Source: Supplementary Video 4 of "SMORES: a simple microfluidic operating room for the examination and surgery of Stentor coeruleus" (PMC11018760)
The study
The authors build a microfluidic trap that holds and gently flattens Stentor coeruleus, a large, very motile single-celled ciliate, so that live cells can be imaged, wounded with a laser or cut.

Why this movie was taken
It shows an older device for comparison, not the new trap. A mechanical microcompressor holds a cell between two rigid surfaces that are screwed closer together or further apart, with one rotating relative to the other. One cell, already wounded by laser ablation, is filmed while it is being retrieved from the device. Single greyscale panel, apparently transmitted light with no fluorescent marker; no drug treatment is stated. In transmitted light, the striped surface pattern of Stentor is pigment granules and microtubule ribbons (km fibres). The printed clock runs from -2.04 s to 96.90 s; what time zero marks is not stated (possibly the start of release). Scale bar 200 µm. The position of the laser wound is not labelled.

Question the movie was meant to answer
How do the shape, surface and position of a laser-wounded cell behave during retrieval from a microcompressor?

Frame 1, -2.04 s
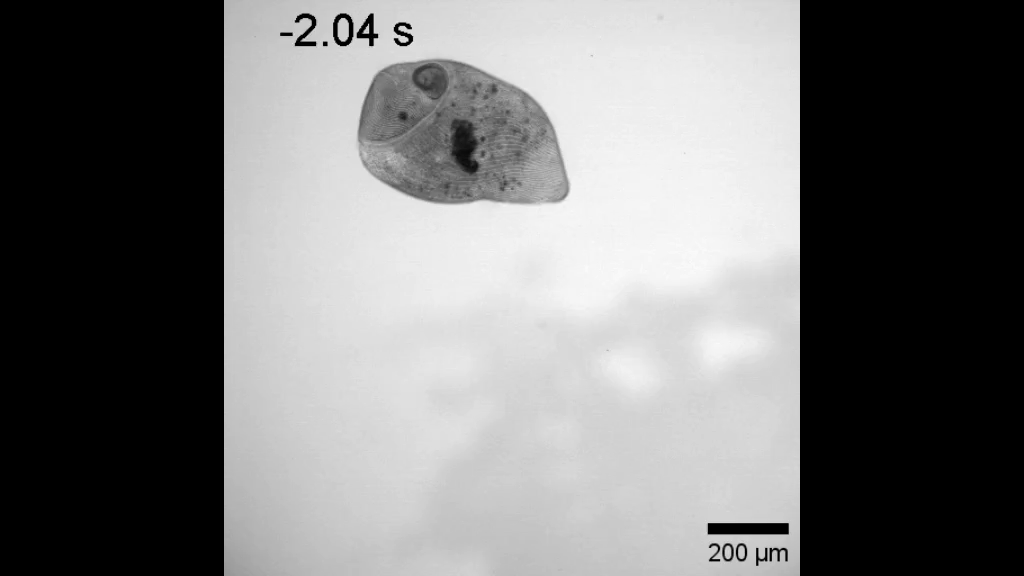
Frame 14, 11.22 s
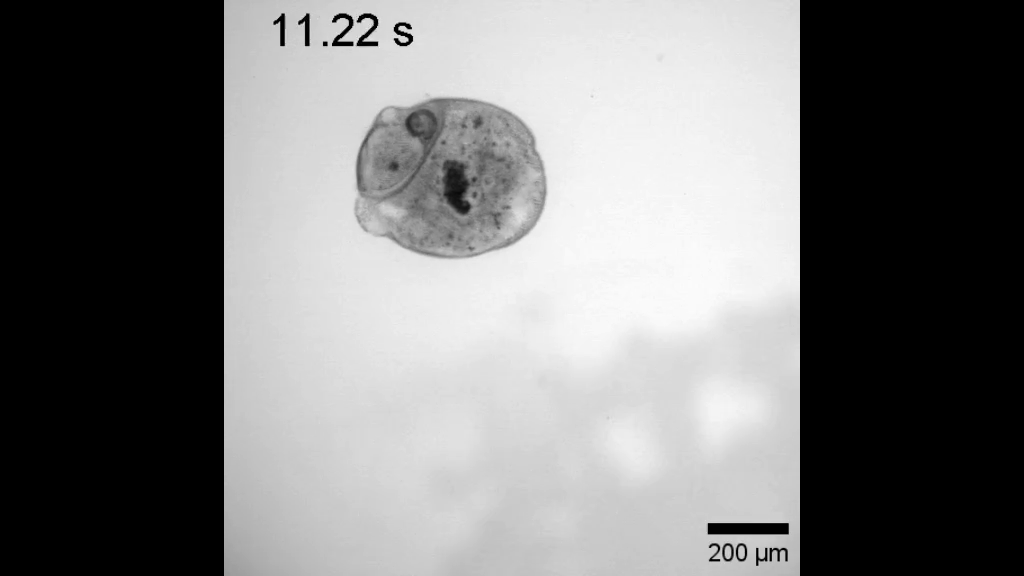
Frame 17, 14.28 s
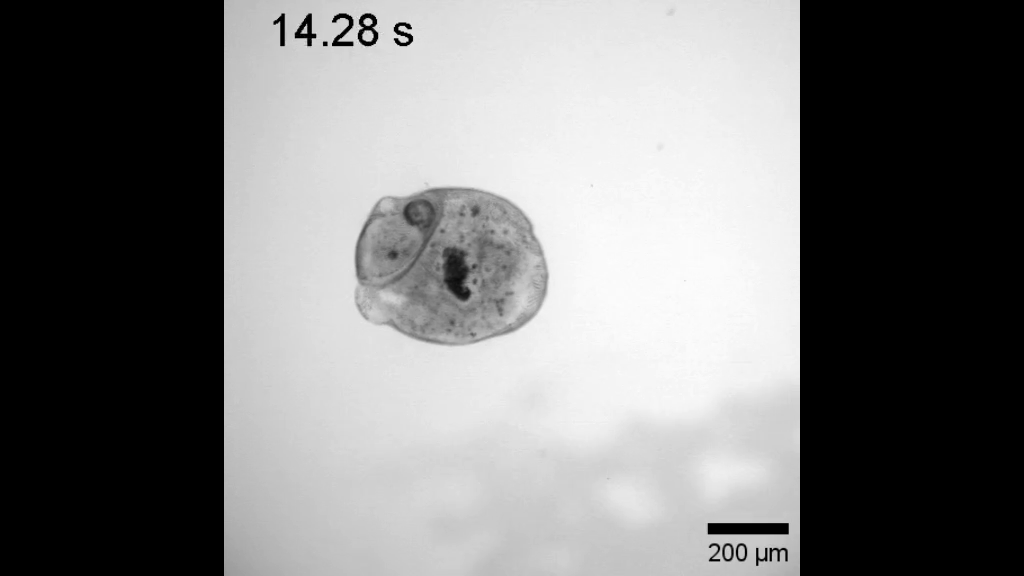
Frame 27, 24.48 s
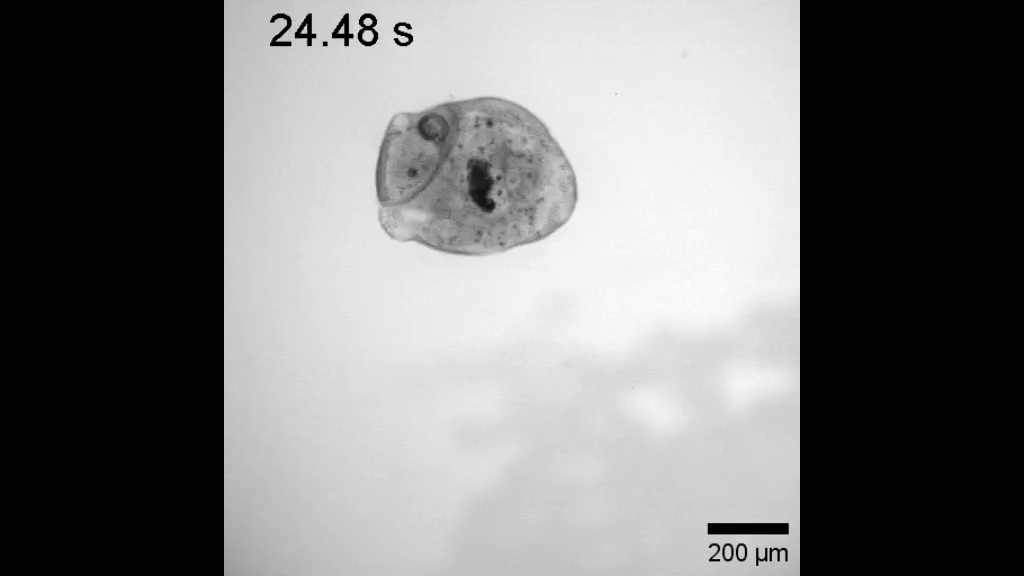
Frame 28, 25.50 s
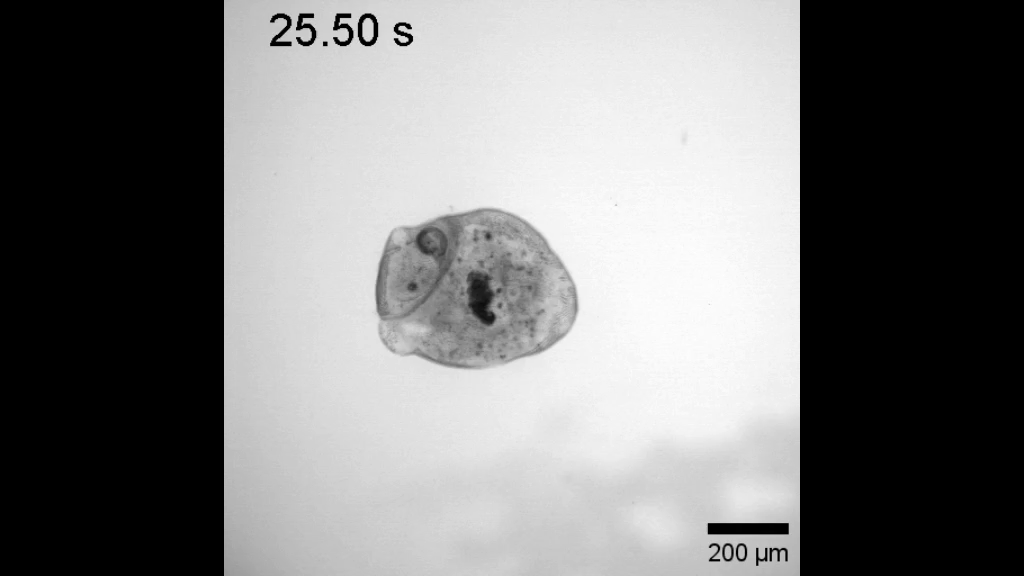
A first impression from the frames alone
Shrinkage is almost entirely posterior: gullet-to-mass spacing stays nearly constant while the body behind the mass collapses. Seen: the distance from gullet to centre of the dark mass is about 180 µm at the start, after contraction, after recoil and near the end (roughly ±10%, estimated by eye). The body posterior to the mass goes from well over 200 µm to almost nothing. The oral lobe also shrinks less than the trunk and makes up much of the final outline. Inference: the cell does not round up uniformly. The oral half and the mass behave as a stiff or anchored unit toward which the posterior cortex is reeled in. Possible causes are a stiffer oral apparatus, myoneme tension concentrated in the trunk, adhesion of the oral half to a plate, or a wound in the posterior flank that draws in. Elastic recoil of a uniform sheet would not predict this.

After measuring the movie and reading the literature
A wounded cell's rear edge pulls in last
In one wounded Stentor freed from a press, the front and rear parts first shrink by similar amounts, and then the rear and lower edge pulls in past inner parts that barely move, leaving granules on the vacated ground.

What could not be tested comes first: this is one cell, with no labelled wound, no unwounded release and no height data. The cause of the shape change is inferred.

The first reader saw that the oral half and the dark mass keep their spacing while the rear collapses, and proposed a stiff or anchored oral unit. The rear collapse is real. Gullet to mass stays at 175-190 µm up to frame 30 and falls to about 160 µm by frame 64; mass to rear margin falls from 286 to 132 µm by frame 64. But the first line runs largely across the body and the second along it, and the front shortens too: front margin to frontal spot goes from 108 to 64 µm.

Splitting the cell at the membranellar band separates two phases. From frame 3 to 52 the lobe loses 46% of its area and the trunk 43%. Varying outline threshold and band position, the trunk loses more in only 10 of 36 settings, so no rear bias is resolved. From frame 52 to 98 the lobe loses about 4% and the trunk 44%, with the trunk losing more in 36 of 36. Over the whole movie the lobe does shrink less (42% against 69%), as the reader said.

Frames were then registered on a debris tuft beside the cell. From frame 46 the front outline and top stay within a few pixels, while the rear margin moves 110 µm and the lower margin 55 µm. The frontal spot moves about 21 µm and the mass up to 33 µm, so the interior is nearly, not wholly, fixed. Of two inclusions behind the mass, one stays within 10 µm to frame 90 while the margin closes on it and is outside the outline by frame 98; the other ends at the margin. Granules remain on the vacated ground.

The best explanation is withdrawal of a wounded or torn rear flank, leaving material on a plate. Figure 6a shows an ablated cell bent around a granular disc, and the text reports curling over the wound and shear damage to this very cell. Bisected Stentor contract around one-sided wounds over 100-250 s and leave adherent debris. Whether the laser wound or the compressor made this edge give way is open, and adhesion of the front half may contribute.

What is new is only a regional measurement of known behaviour in one cell. The other three movies show no release. Its main use is a caution: the two phases should not be read as one strain pattern.

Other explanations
(a) Stiff oral unit (first reader). For: lobe area stable after f52 (4% loss) and smaller whole-movie loss, 36 of 36 settings; spot-to-mass falls only 12%. Against: from f3 to f52 the lobe loses about as much as the trunk (46% against 43%), and front margin to spot falls about 40% by f64. About 12% as stiffness.
(b) Front half or interior adhering to a plate. For: front outline and inclusions nearly fixed in the debris frame. Against: spot and mass do shift 20-33 µm. Not separable from lack of force there; may act together with the best explanation. About 35% as a contributor.
(c) Myoneme tension in the trunk. For: the rapid f2-f3 change shortens mass-to-rear by 26% with gullet-to-mass unchanged, like ordinary contraction (established knowledge). Against for the late phase: slow, leaves debris; myonemes mattered little for wound contraction in PMC8017755. About 10% as late driver.
(d) Tilt or foreshortening. Against: spacing behind the mass is kept (46-50 µm) and an inclusion passes outside the edge. Height is unmeasured; thickening may explain the early phase. About 5% for the late phase.
(e) Measurement geometry. Partly true: gullet-to-mass runs largely across the body, mass-to-rear along it, so the reader compared different directions. Torn frames 31, 35, 38, 39, 57, 67 were avoided.

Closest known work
Nearest: PMC11018760 (opened), the same movie: damage on release, curling over the wound, debris matching the ablated region. New here: only the lobe-against-trunk and landmark measurement in one cell.
PMC8017755 (opened): bisected Stentor contract or fold around a one-sided wound in about 100-250 s (22 of 26 cells in its milder regime); spilled cytoplasm sticks to the substrate and remains as debris; myonemes of low importance. Same: local retraction, similar time scale, adherent debris. Differs: cutting, no compression, no front-against-rear measure in the passages read.
PMC8511388 (opened by search words): anatomy and regeneration; nothing on this shape change.
PMC13525611 (abstract only): syntaxin and survival after wounding.

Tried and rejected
Stripe-coherence map to find the wound: trunk 0.29 at f2, 0.27 at f3, no patch. By eye the fine stripes are weaker from f3, which could mean ablation at time zero; not established.
Automatic mass segmentation failed at f86 and f98. Automatic inclusion tracking jumped at f77-80 (upper) and at f98-100 (lower, caught the mass tip); those points were read by eye.
Granule-field matching before f80 was weak. Total optical density fell from 7712 to 5380, but dark areas saturate and debris lies outside the mask, so it was not used.
My first statement that early shrinkage is equal front and rear was narrowed after a check: no bias is resolved, but the ranges are wide.

